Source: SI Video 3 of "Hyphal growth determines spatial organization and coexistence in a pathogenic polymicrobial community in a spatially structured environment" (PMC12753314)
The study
The authors grow mixtures of three microbes found together in chronically infected lungs, Pseudomonas aeruginosa, Staphylococcus aureus and the fungus Candida albicans, on open agarose surfaces and in microfluidic boxes modelled on the size of lung alveoli. They ask how confinement in space affects the community.

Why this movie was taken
It is one of the two-species experiments used to work out what each member contributes. Here C. albicans is left out. The box holds P. aeruginosa (PA01 reference strain, eCFP, shown blue) and S. aureus (SH1000, eGFP, shown green), with fluorescence apparently overlaid on grey brightfield. A single square box is shown, 150 µm per side and 8 µm deep, with one closed end and an entrance onto a main channel continuously perfused with artificial sputum medium at 37 °C. Imaging is hourly with a 40x objective; the printed clock runs from 00:00 to 21:00 hours. No scale bar is visible in the frames supplied.

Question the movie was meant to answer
Without C. albicans, how do the two bacteria grow and distribute themselves within the box over time?

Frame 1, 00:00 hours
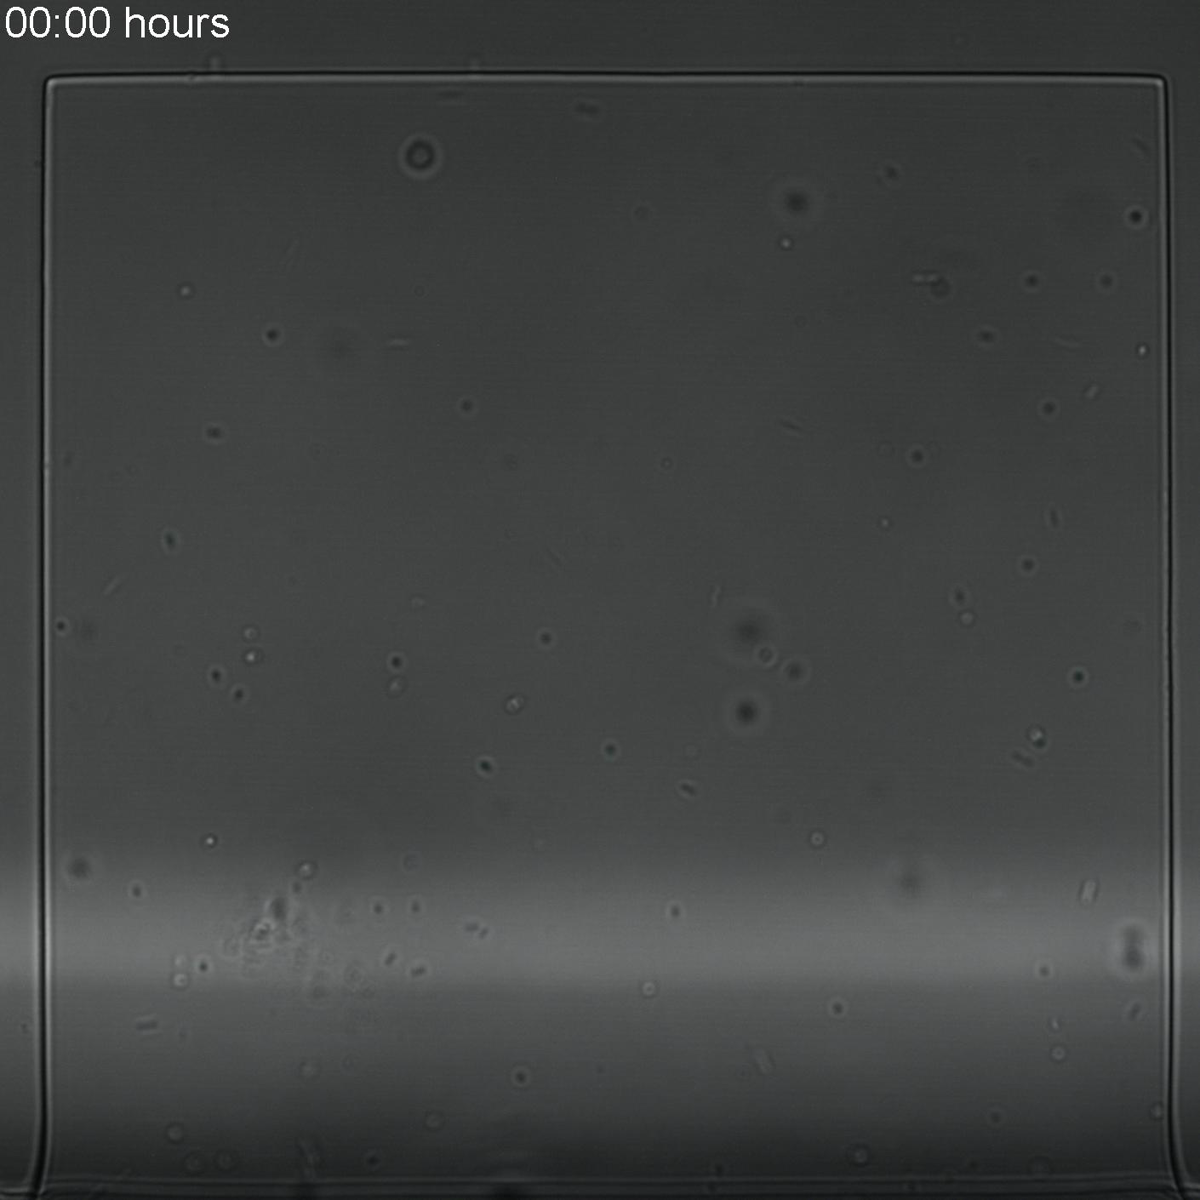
Two bacteria have just been seeded into a dead-end chamber that flow feeds only through its mouth, so they must share whatever diffuses in from the channel. P. aeruginosa is a rod that swims with a polar flagellum and crawls with type IV pili. S. aureus is a non-motile coccus whose daughters tend to stay together in clusters. In other co-cultures, P. aeruginosa often suppresses S. aureus with respiratory inhibitors such as HQNO, with siderophores that take up iron, and with the staphylolytic protease LasA, although the outcome depends on strain and conditions. The experiment asks whether the two share, partition or contest this space when C. albicans is absent, and whether growth pushes cells out through the entrance.

At the start, the community is sparse: scattered single cells and pairs occupy the whole box, with no colony or packed layer, so crowding should not yet limit growth. Short rods are probably P. aeruginosa and round bodies probably S. aureus, but a rod seen end-on also looks round. The most blurred dark bodies may be cells at other heights in the 8 µm depth, or debris and device marks. Almost no eCFP or eGFP signal shows at this display setting, so neither species' abundance can be judged yet.

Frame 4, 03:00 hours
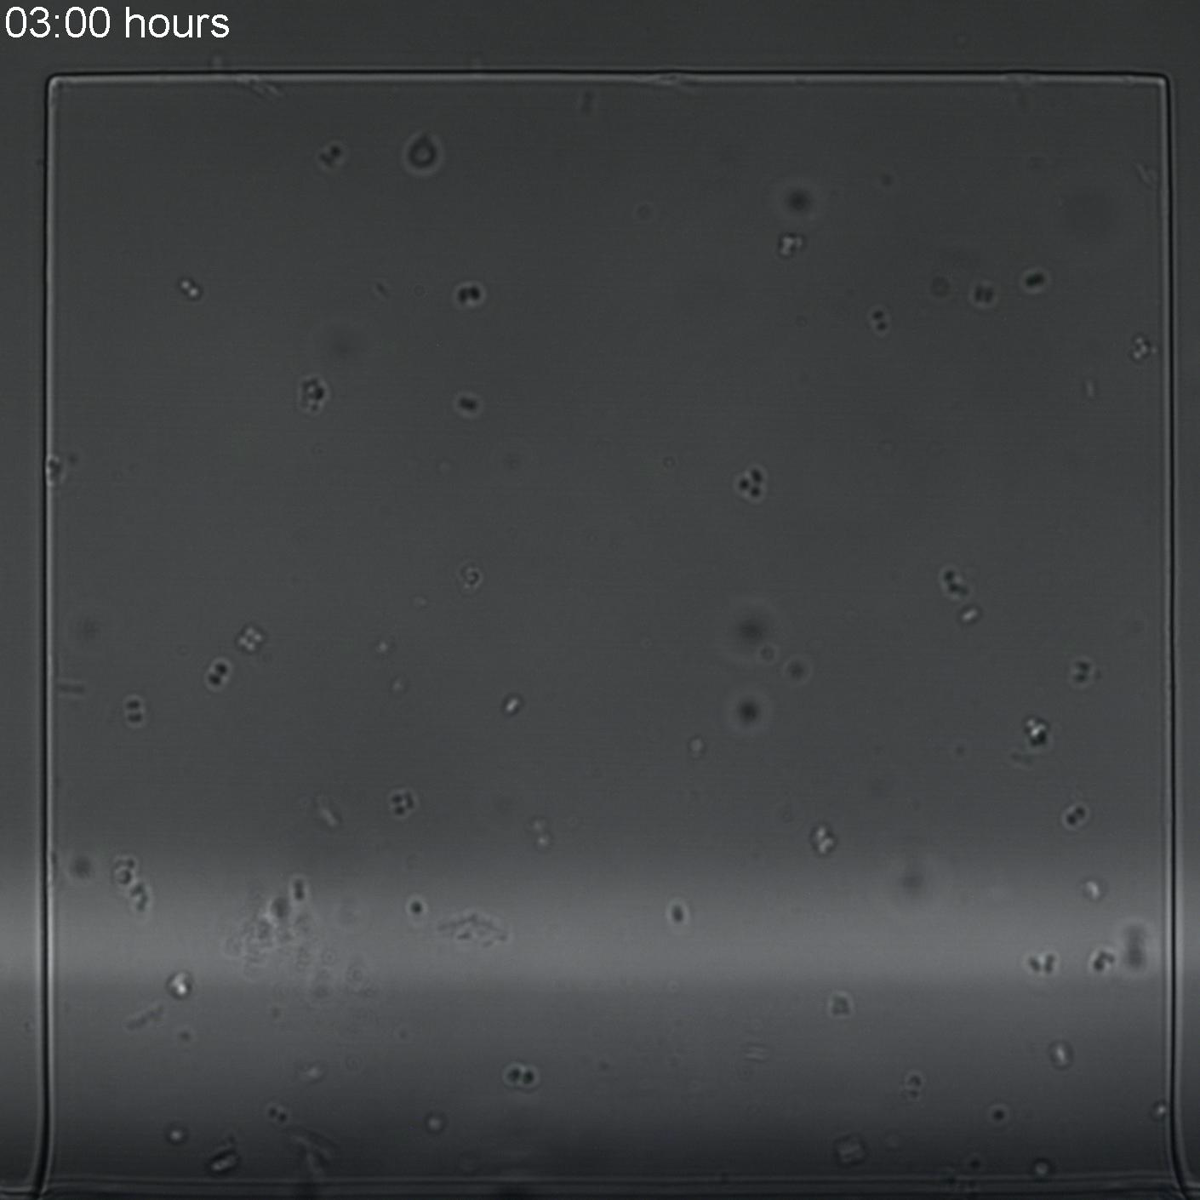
Both species have left lag and begun dividing, and already they build different kinds of group. Single cocci, probably S. aureus, stayed mostly undivided through the first hour. Pairs appear by 02:00 and compact triplets and tetrads by 03:00, several exactly where a lone coccus sat. The square tetrads fit S. aureus dividing in successive perpendicular planes, with daughters held together by incompletely split cell wall. Other clusters sit where no cell was before, so some cocci probably drifted in or settled.

P. aeruginosa starts two kinds of foothold. Near the entrance, a couple of rods have become a small flat raft, consistent with division while attached to the surface. On the closed wall, where no rod sat at 00:00, a few thin rods have settled at two places by 01:00 to 02:00 and are still there at 03:00, probably swimmers that attached on reaching the dead end. Many other rods have left their starting positions, by swimming or being carried away. Cocci multiply from the closed end to the mouth, so neither nutrient depletion nor antagonism visibly stops them yet. eCFP and eGFP remain too faint to confirm identities.

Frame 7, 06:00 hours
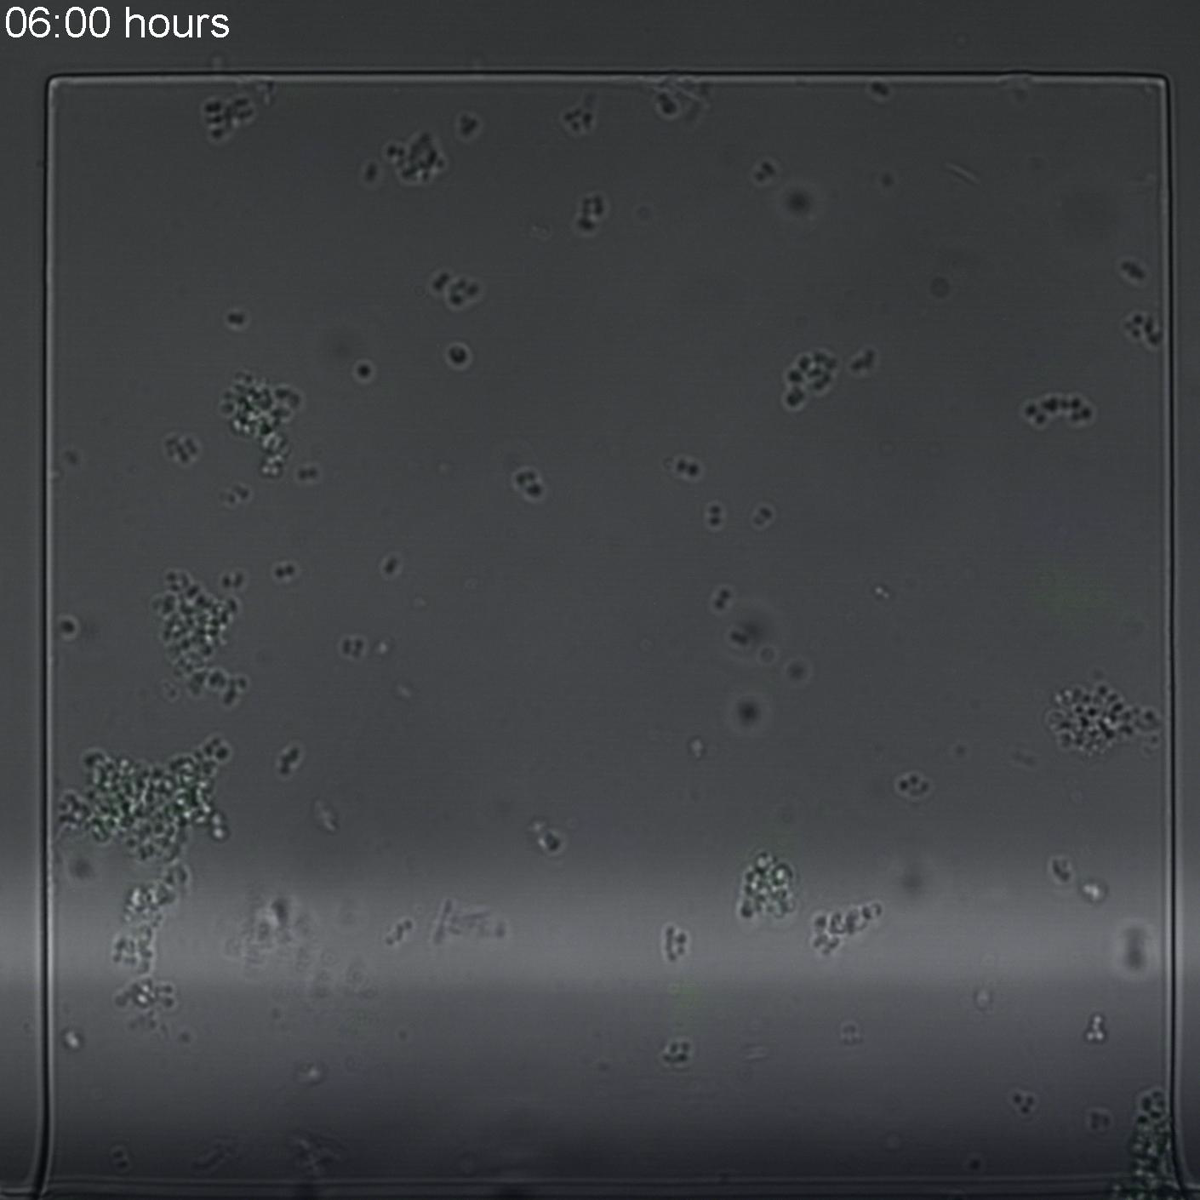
S. aureus now dominates what is visible, and cells still come and go faster than they divide. From 04:00 to 05:00 the covered floor more than tripled, from about 3% to 11%, too much for division alone, so cocci probably washed in from the channel. From 05:00 to 06:00 it did not rise at all, and many small clusters moved or vanished. Since S. aureus cannot swim, weakly attached clusters are probably carried by fluid movement, perhaps nudged by swimming rods, and stick through surface adhesins on contact. Pairs and small groups remain, but irregular packets of tens of cocci have formed, with faint eGFP supporting their identity. The big aggregate beside one side wall shows the same turnover: only a few small groups lay there at 05:00, and an hour later it holds roughly a hundred cocci, probably by joining as well as dividing.

P. aeruginosa is far scarcer but holds on. Its raft near the entrance rearranges and barely expands, and a short chain of rods near the mouth becomes partly overlaid by cocci. Its group on the closed wall has grown into a small tangle. Daughters may be leaving as swimmers, so slow division is not proven. Nothing yet shows S. aureus being inhibited.

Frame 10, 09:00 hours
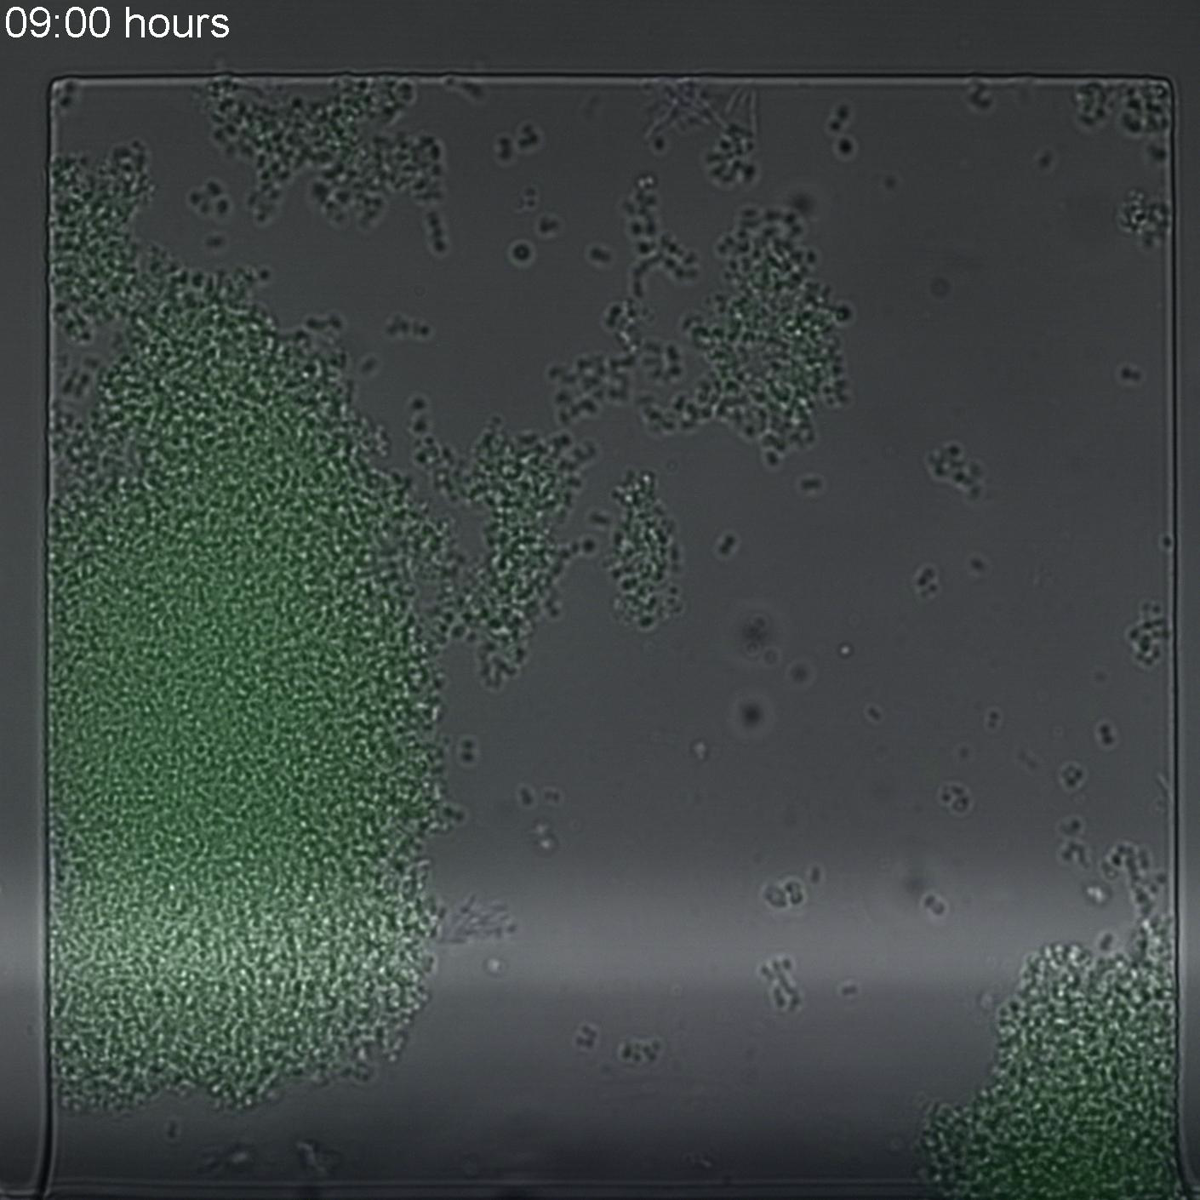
S. aureus is now in rapid growth, and one colony along the side wall has taken over roughly a third of the box. Between 06:00 and 07:00 the separate aggregates there became one mass about four times the area of the earlier aggregate, too fast for division alone, so they grew into each other and joined. The mass then roughly doubled each hour, from about 1,900 µm² at 07:00 to 3,600 at 08:00 and 7,500 at 09:00, which division with some merging could explain. The eGFP is strongest in the interior, probably because cocci are stacking in the 8 µm depth, so area underestimates the growth.

The second colony, at the entrance corner, differs: few cocci remained there at 07:00, yet a large mass filled it by 08:00. Cells probably arrived from the channel or its walls. Clusters near the closed end also enlarge, so nutrients still reach them.

P. aeruginosa remains a minority. The small raft near the entrance barely grew and now touches the S. aureus front. On the closed wall, however, the rods seen earlier have multiplied from a handful into a splayed clump, so this lineage is growing at the dead end, farthest from the feed. No antagonism is visible in either direction.

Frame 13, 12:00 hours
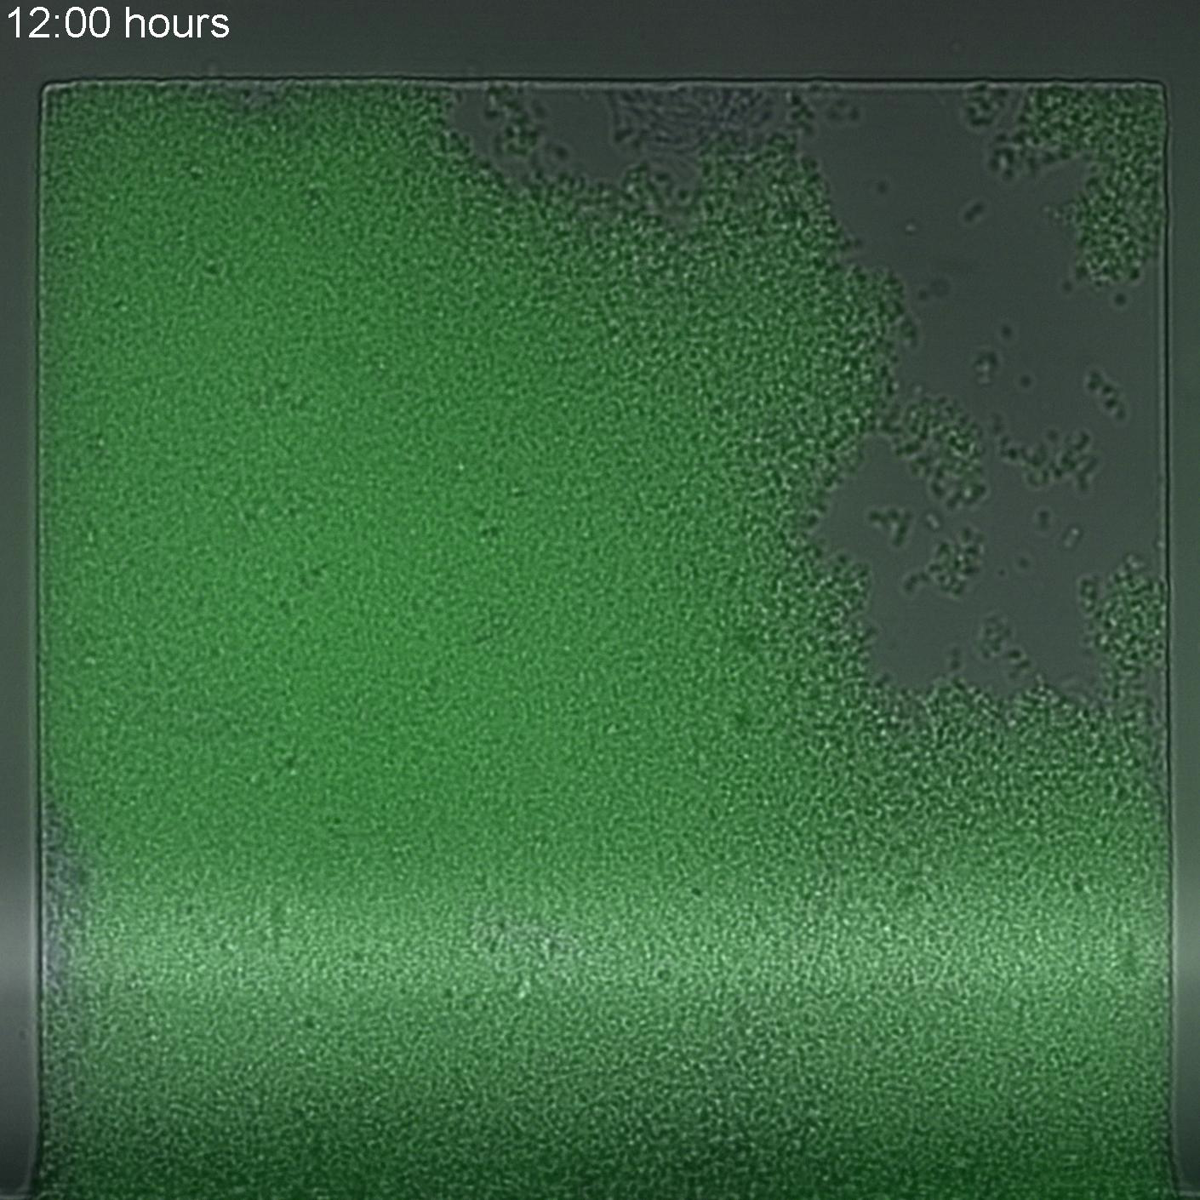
S. aureus has turned separate colonies into one nearly continuous layer, now filling roughly nine-tenths of the box. The main colony spread to the mouth and absorbed neighbouring clusters. By 11:00 a loose band of cocci already bridged it to the entrance-corner colony beside the mouth, and by 12:00 the two were one. Covered area rose from about 46% at 09:00 to 65%, 84% and 92%: the steps were large until 11:00 and then halved, as expected when a colony gains ground mainly at its margin and open floor runs out. Rising eGFP in the interior suggests that cocci are also stacking upward, so slower spread need not mean slower division. Because daughters cannot crawl away, division probably pushes the margin outward. With the mouth now occupied, further growth could push cells into the channel, though none is seen leaving.

P. aeruginosa does multiply, but in pockets: the clump at the closed wall has become a broad patch with faint eCFP, and a second patch has appeared along the side wall near the entrance. Its older raft lay in the advancing S. aureus's path, and a faint patch there suggests it was surrounded rather than expelled. Crowding probably restricts P. aeruginosa; no S. aureus clearing shows antagonism.

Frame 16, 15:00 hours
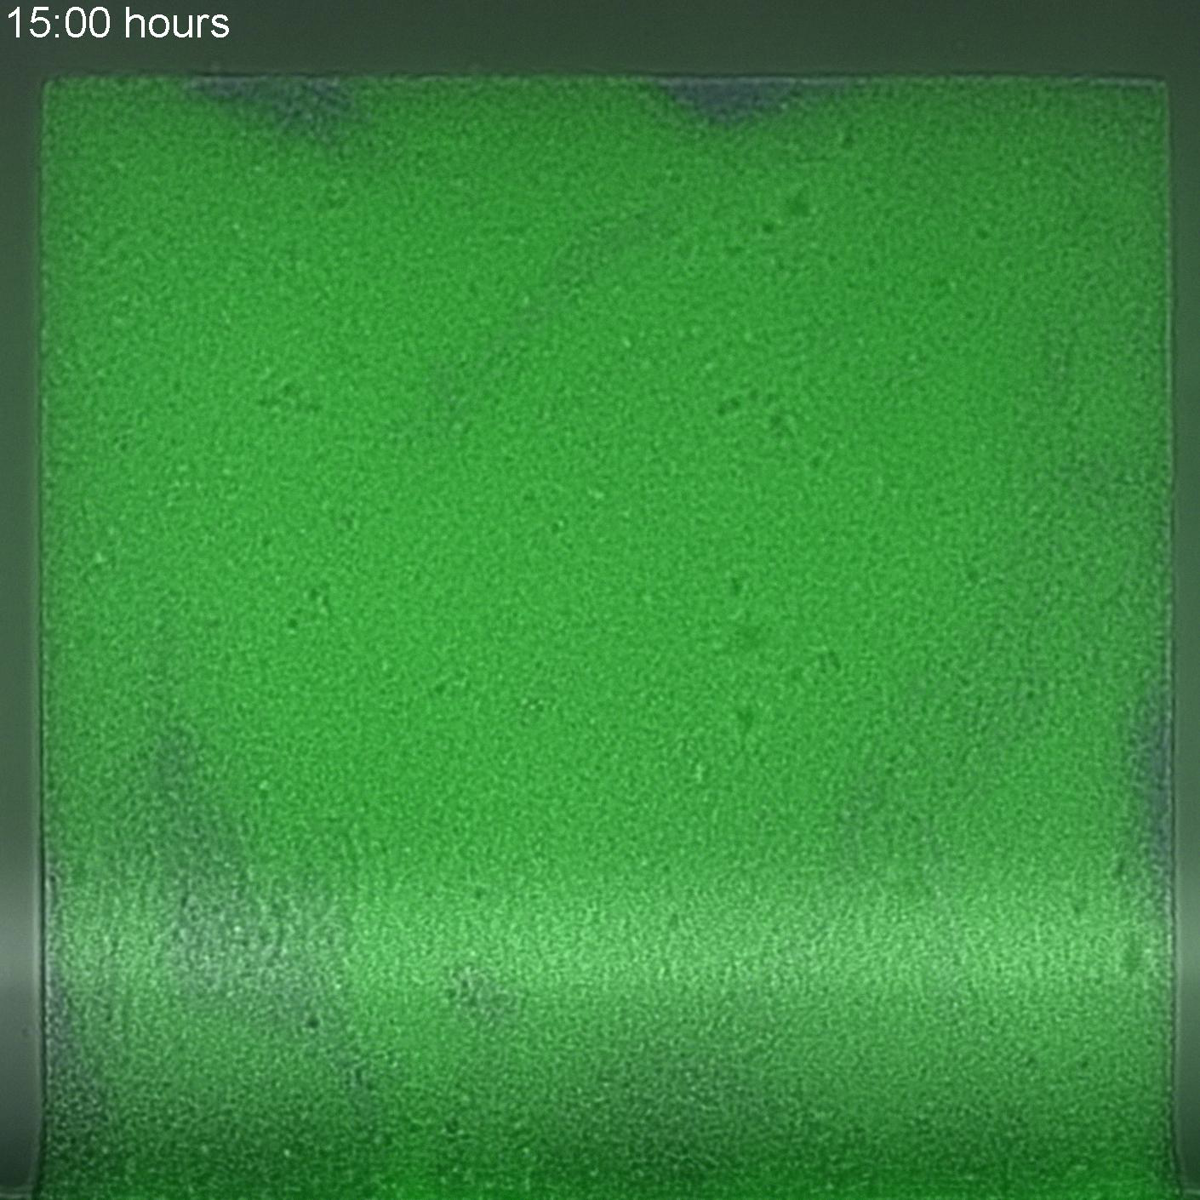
S. aureus has now filled the box, so growth can no longer go into open floor and must go into depth or out of the mouth. Its margin roughly halved the remaining gap by 13:00 and erased it by 14:00. Interior eGFP kept rising to 15:00, consistent with denser stacking, though glow from outside the focal plane probably adds to it.

P. aeruginosa persists and serves as a tracer of movement. A patch inside the layer became clear at 13:00, enlarged by 14:00, and by 15:00 lay nearer the mouth, drawn out lengthwise. The side-wall patch near it shifted the same way. Probably dividing cells in the packed mass push their neighbours toward the only exit, although some rods may crawl. The two patches at the closed wall stay there, as expected where little growth lies behind to push them, and one has enlarged. A faint strand has also appeared in mid-box, pointing from near one of them toward the mouth, probably rods drawn out by the same movement. A further patch is now distinct on the opposite side wall. P. aeruginosa is thus still multiplying, mostly at edges, without clearing S. aureus.

